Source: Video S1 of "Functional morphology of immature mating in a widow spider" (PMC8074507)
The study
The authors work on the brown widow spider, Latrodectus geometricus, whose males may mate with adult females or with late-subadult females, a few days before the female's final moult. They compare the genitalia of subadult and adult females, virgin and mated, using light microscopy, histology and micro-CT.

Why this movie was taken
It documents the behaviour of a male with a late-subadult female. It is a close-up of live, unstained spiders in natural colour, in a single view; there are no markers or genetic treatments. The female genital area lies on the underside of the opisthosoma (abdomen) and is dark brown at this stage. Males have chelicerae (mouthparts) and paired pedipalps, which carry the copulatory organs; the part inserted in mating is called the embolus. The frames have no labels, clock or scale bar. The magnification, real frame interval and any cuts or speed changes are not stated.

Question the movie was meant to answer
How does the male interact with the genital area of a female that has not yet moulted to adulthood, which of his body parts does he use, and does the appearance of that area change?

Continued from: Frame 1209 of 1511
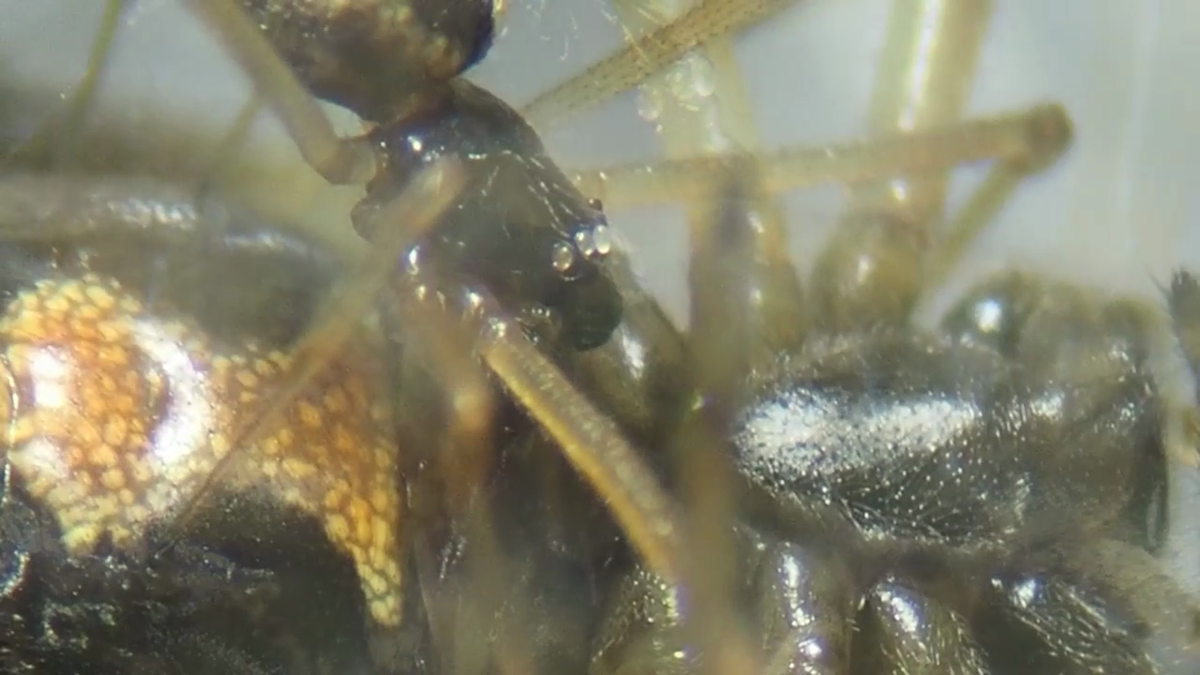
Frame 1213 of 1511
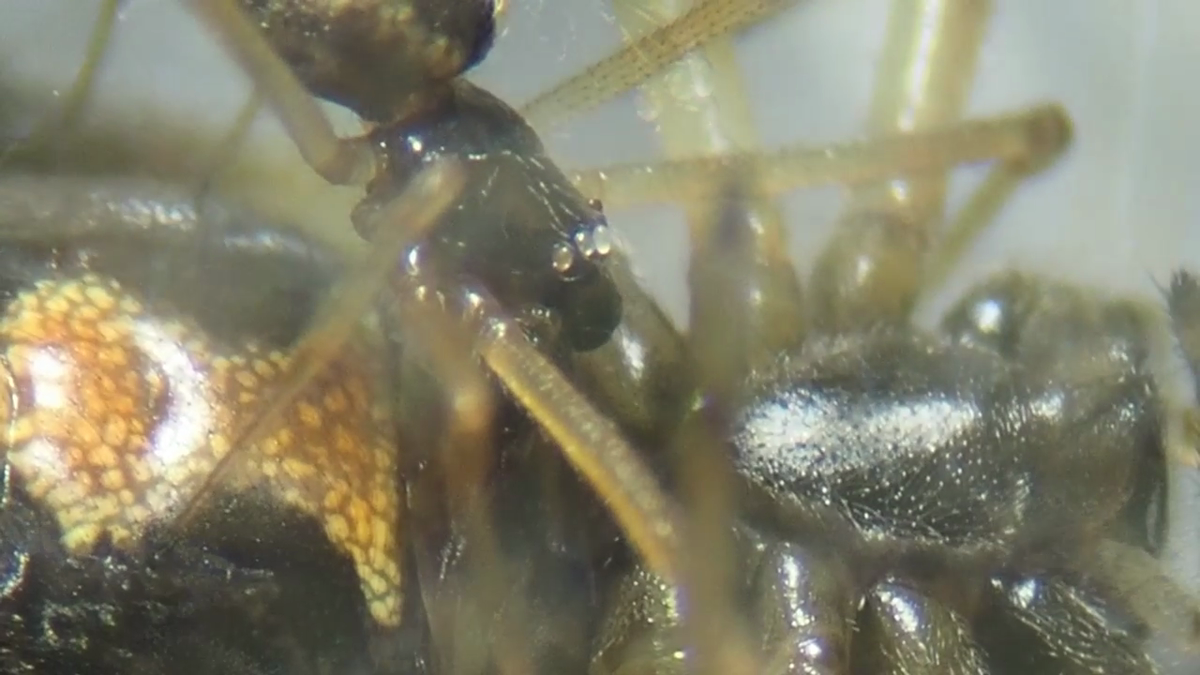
Neither spider visibly changes posture over these few frames. The male keeps his prosoma low over the female's genital region, with his legs braced and the dark knob, probably a palp, still tucked below his eyes, while she stays motionless. The interval is much shorter than one of the pumping cycles seen earlier, so this stillness could be a pause between pulses in a continuing coupling or a brief hold while he repositions. It does not show that pumping has stopped.

His head and leg still hide the bulb and any chelicera contact, so I cannot judge insertion or haematodocha filling. The droplet-like glints near the female's leg fade as the last of the dissolve clears, so they are not evidence of fluid from her genital region. Her hourglass pigment is unchanged, and no tear in the exposed cuticle is discernible.

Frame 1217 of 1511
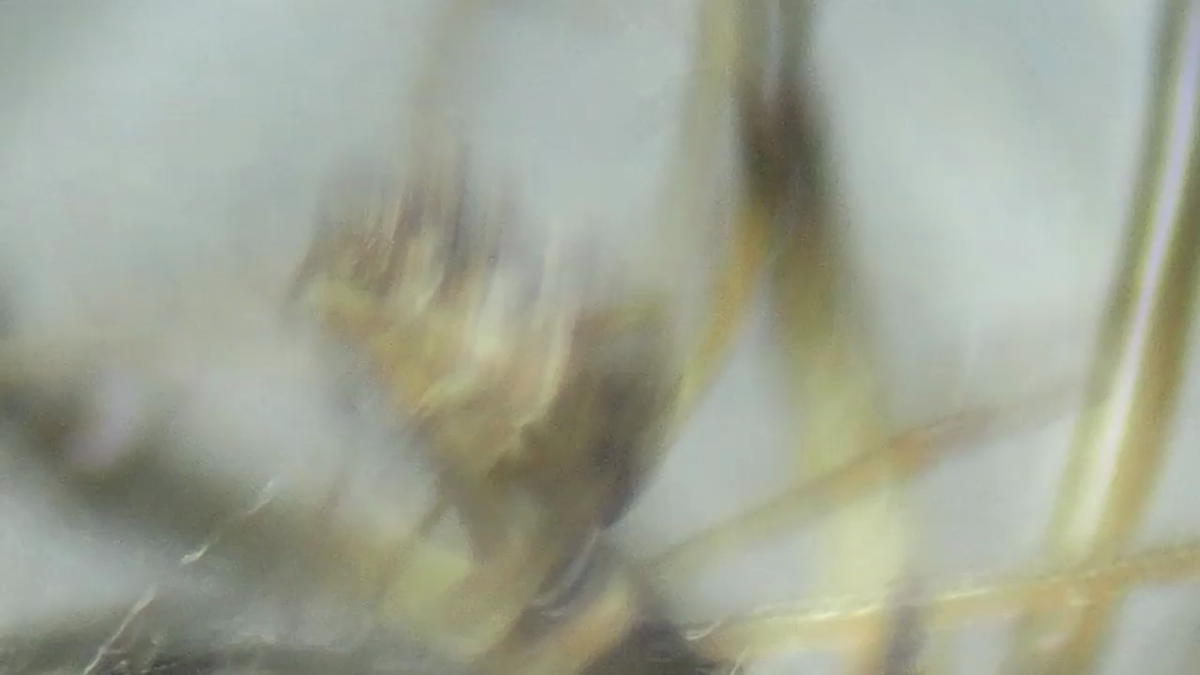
The male's opisthosoma is probably moving quickly here, but this is a different view, so it cannot be read as the next step after the quiet hold. The female's hourglass and the male's low prosoma vanish within two frames, too abruptly for him to have dismounted; a cut or sudden camera shift with an unknown gap is more likely.

A mottled brown body among slender legs is probably his opisthosoma. Its upper part is streaked lengthwise, while a nearby thread, probably silk, and a large leg stay fairly crisp, so the streaking may come from his own movement rather than the camera alone. In widow spiders generally, courting males vibrate the opisthosoma, sending signals through silk or the female's body; a jerk while re-bracing or pumping is equally possible, and defocus leaves this tentative.

His palps and chelicerae and her genital region are not discernible, so nothing here tests whether coupling continues or her cuticle has opened.

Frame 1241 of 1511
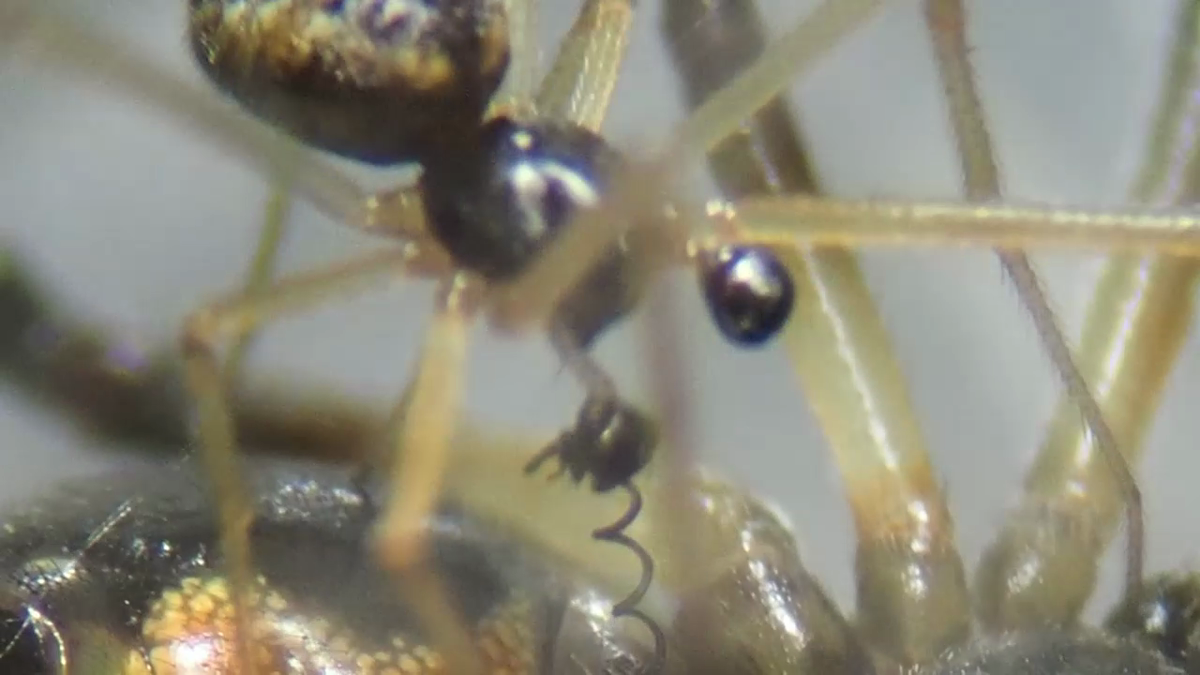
The male is pulling out of a coupling, giving the strongest evidence so far that an embolus had been inserted. He starts low on the female, then lifts and backs his prosoma away. One palp rises into view as a smooth, compact knob. The other lags at her genital region, then rises with its bulb sclerites splayed and a long, dark corkscrew trailing toward her.

That corkscrew is almost certainly the embolus. In this species the embolus at rest is coiled around the bulb (PMC11963396), and the spread loops suggest that his retreat is drawing it out like a spring while its tip is still held in her duct. The tip is not clear, so it may instead have just slipped free; breakage near the tip, which is usual in this species, cannot be judged.

His opisthosoma blurs repeatedly beside sharper legs, supporting rapid jerking. The female barely moves. An embolus this deep implies a way through her old cuticle, which fits the torn rim seen earlier, but does not tell whether his chelicerae or palps opened it. The rim itself lies below this view.

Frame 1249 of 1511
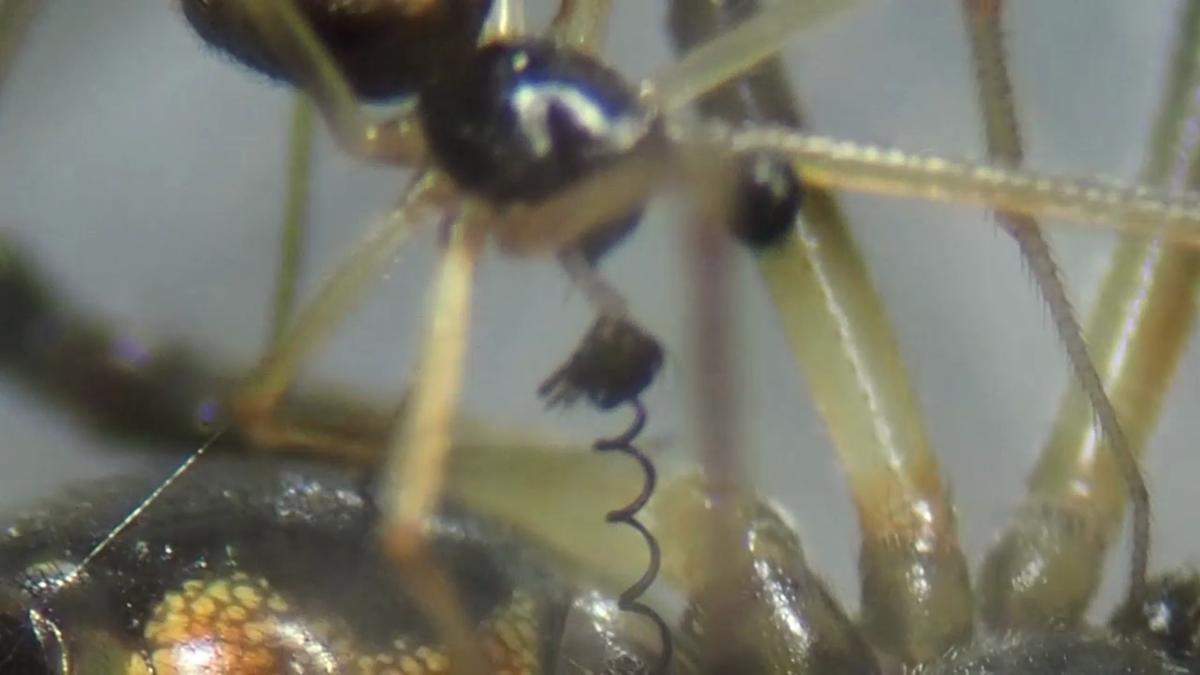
The male draws the coupled palp farther from the female, and more of its corkscrew embolus comes into view. Her hourglass stays fixed while his prosoma and bulb rise together, mostly in one short lift followed by a near-hold, as his legs re-brace. The free palp lifts with them.

The visible turns keep almost the same spacing and rise with the bulb, while roughly one more turn appears near her body. This weakens my spring-stretching explanation: over this lift, the embolus probably behaves as a fairly stiff, preformed coil being withdrawn, perhaps unscrewing from her coiled duct, although some of the extra length may simply have been hidden below the view. In widows generally, a long coiled embolus follows a similarly coiled duct to the spermatheca.

The lower end still reaches her genital region, so the tip may remain inside, but it is out of view. Neither complete release nor breakage can be judged, and the cuticle opening stays unseen.

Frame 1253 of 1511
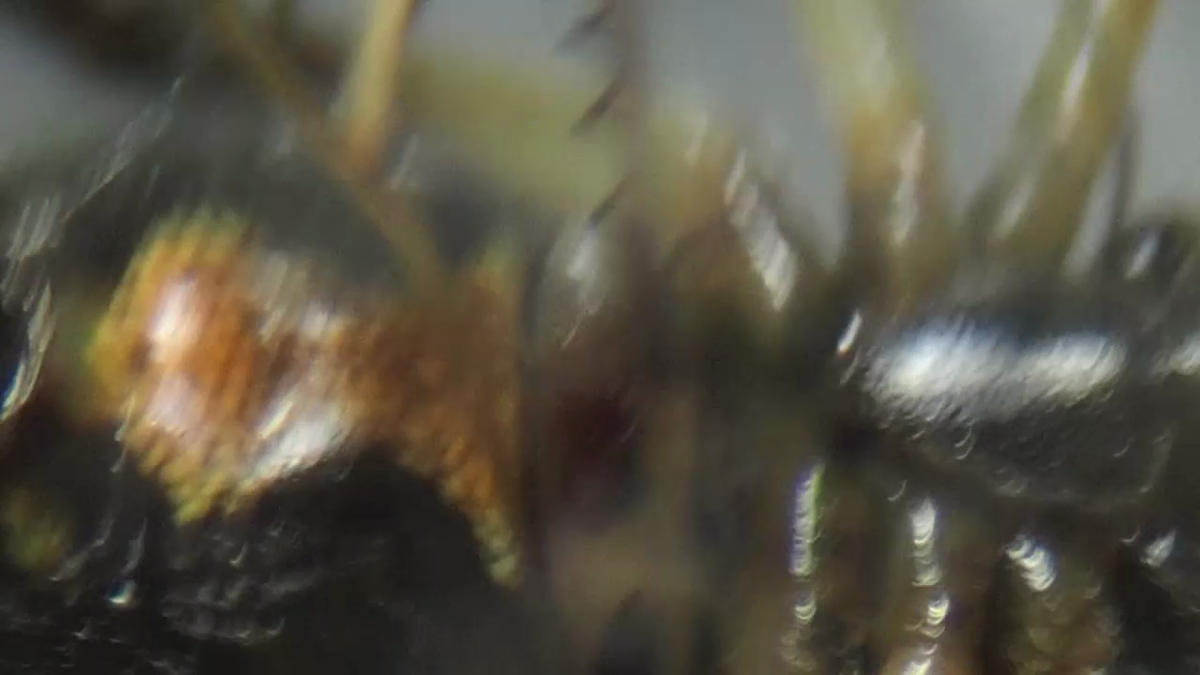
The male's embolus probably still spans the gap to the female's genital region, and no new step in the withdrawal can be read. Her hourglass and limb bases and his planted leg all sweep together across the view, so the camera has shifted down onto her underside and neither spider has necessarily moved. His prosoma and palps are now out of view.

Three short, dark oblique strokes above her are probably turns of the corkscrew. Their spacing is close to that before the shift, which supports a fairly stiff, preformed coil rather than a stretching spring. They line up toward a dark reddish-brown patch just ahead of the hourglass, probably her genital area, now no longer hidden by his head.

The lowest part of the coil is lost in motion blur against her body, so I cannot tell whether its tip is still inside her, has slipped free or has broken. The same blur means that the lack of a visible tear or fluid does not show that her cuticle is intact.

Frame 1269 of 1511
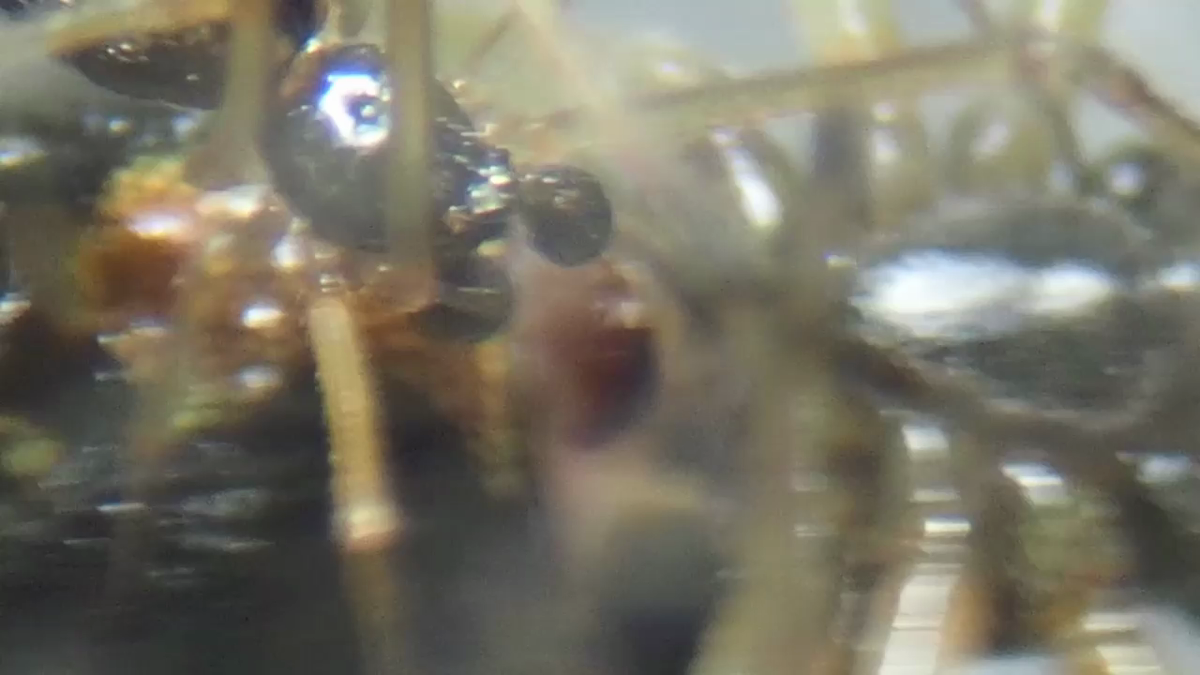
The male has withdrawn his embolus and is already returning to the female's genital region, perhaps for another insertion attempt. Once the camera steadies, no corkscrew spans the space above her, so the coil still in place at my last note has come out. The moment of release is lost in blur, and an embolus tip broken off inside her would not be visible.

His absence exposes the genital area as a glossy, dark reddish-brown mound just ahead of the hourglass. A pale, jagged flap stays on its forward rim through several frames, even as his legs move past. It matches in place and shape the notched edge seen while he was working at the site before the coupling, so it is probably the same tear in her old cuticle, still open after withdrawal. Fresh fluid is not evident.

He then re-plants his legs and lowers his prosoma quickly, bringing two rounded palps beside the mound. Neither trails a visible coil, so the embolus has probably sprung back around its bulb, as expected of a stiff, preformed structure. The female remains still.

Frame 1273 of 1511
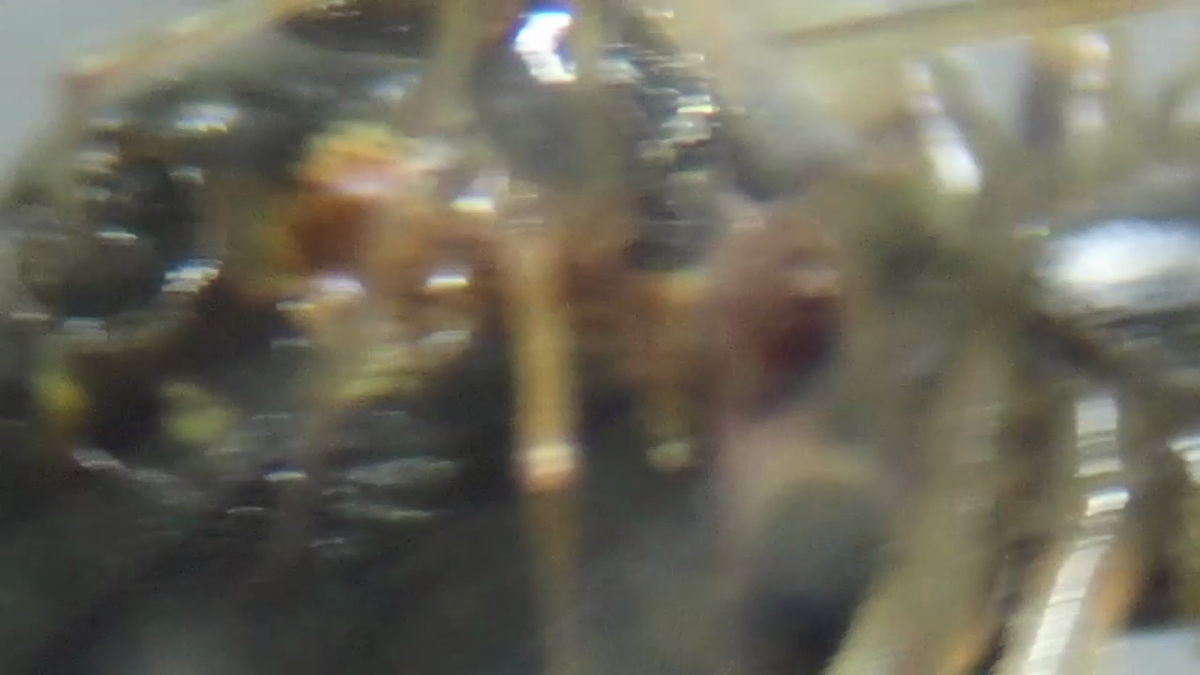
Neither spider clearly takes a new step here. The female's hourglass, her genital mound, the male's prosoma and his planted leg all shift together and keep nearly the same spacing, so the camera has moved rather than either animal. The male therefore stays low over the front of her opisthosoma, after the quick descent I described last time, and she remains still.

His palps are still near the dark reddish-brown mound, but motion blur softens their outlines, so I cannot tell whether either has begun to probe or couple. No embolus coil is discernible, though blur could hide one. He is probably between insertions, with the bulb's sclerites back at rest.

The pale edge on the mound moves with it but is now only a smear. It therefore belongs to that surface or to light reflected from it, and the case for opened cuticle is neither stronger nor weaker.

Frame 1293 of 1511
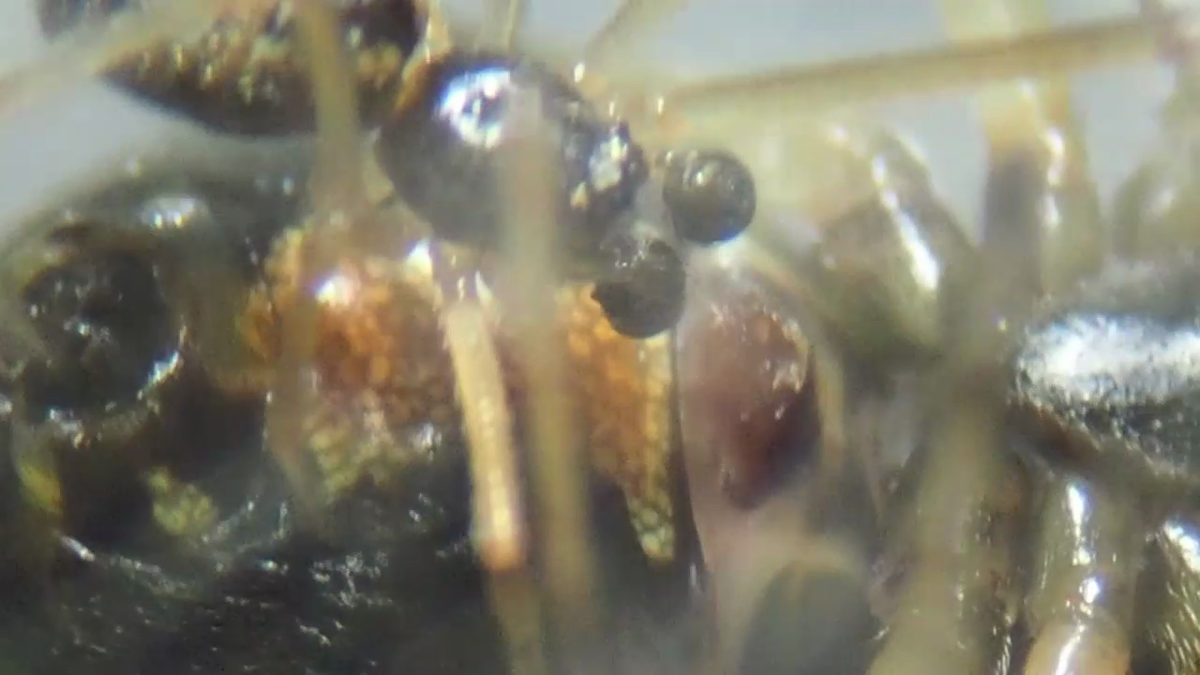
The male is between insertions, re-bracing over the front of the female's hourglass with neither palp coupled. Both bulbs are now sharp and show as compact, dark, rounded bodies just behind her genital mound, with no coil bridging the gap. This strengthens my inference that the embolus has returned to its rest position, although a broken tip would still be out of sight. The palps draw in close to his face, then project forward again as his prosoma lifts slightly, so he has not committed to a new insertion.

A pale leg, probably his, lies across or above the mound partway through and then swings away. It may be feeling for the site, as spider legs carry touch and chemical sensors, or only taking a new foothold.

The uncovered mound is dark reddish brown, and the pale, jagged flap persists on its forward rim. Its constancy under changing views favours torn cuticle over glare; how deep the opening goes cannot be seen. She stays still.

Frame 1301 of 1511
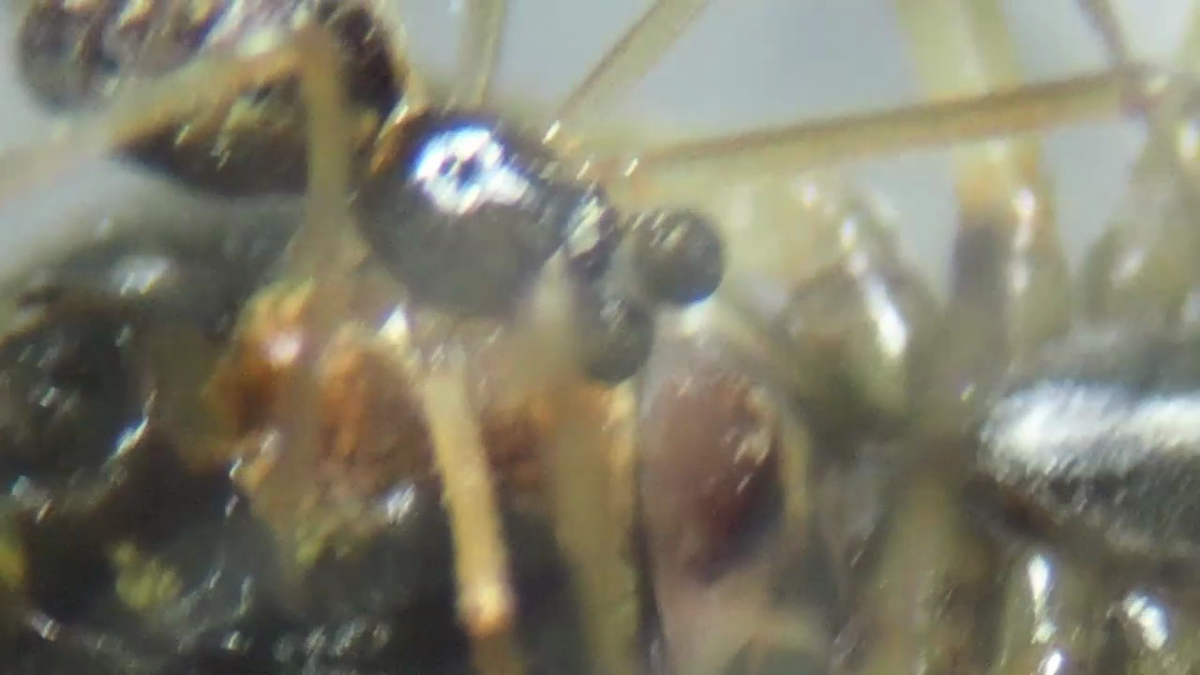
The male stays between insertions, shifting his weight slightly toward the female's genital mound without coupling. Most of the apparent movement is a camera shift, since her mound, sternum and limb bases all move together. Measured against them, his prosoma and opisthosoma edge forward a little while his palps hardly move, so the bulbs end up closer to his face. He is probably leaning in over planted legs rather than reaching with the palps.

A limb that crossed his prosoma, probably one of his own legs, drops until its upper end lies beside the nearer bulb. It may be re-bracing before another attempt or feeling the surface. Both bulbs remain compact, with no visible coil or swollen membrane, consistent with emboli at rest.

The pale flap keeps its place on the mound's forward rim, as expected of a torn edge, but softening focus adds nothing about how far the cuticle is open. She stays still.

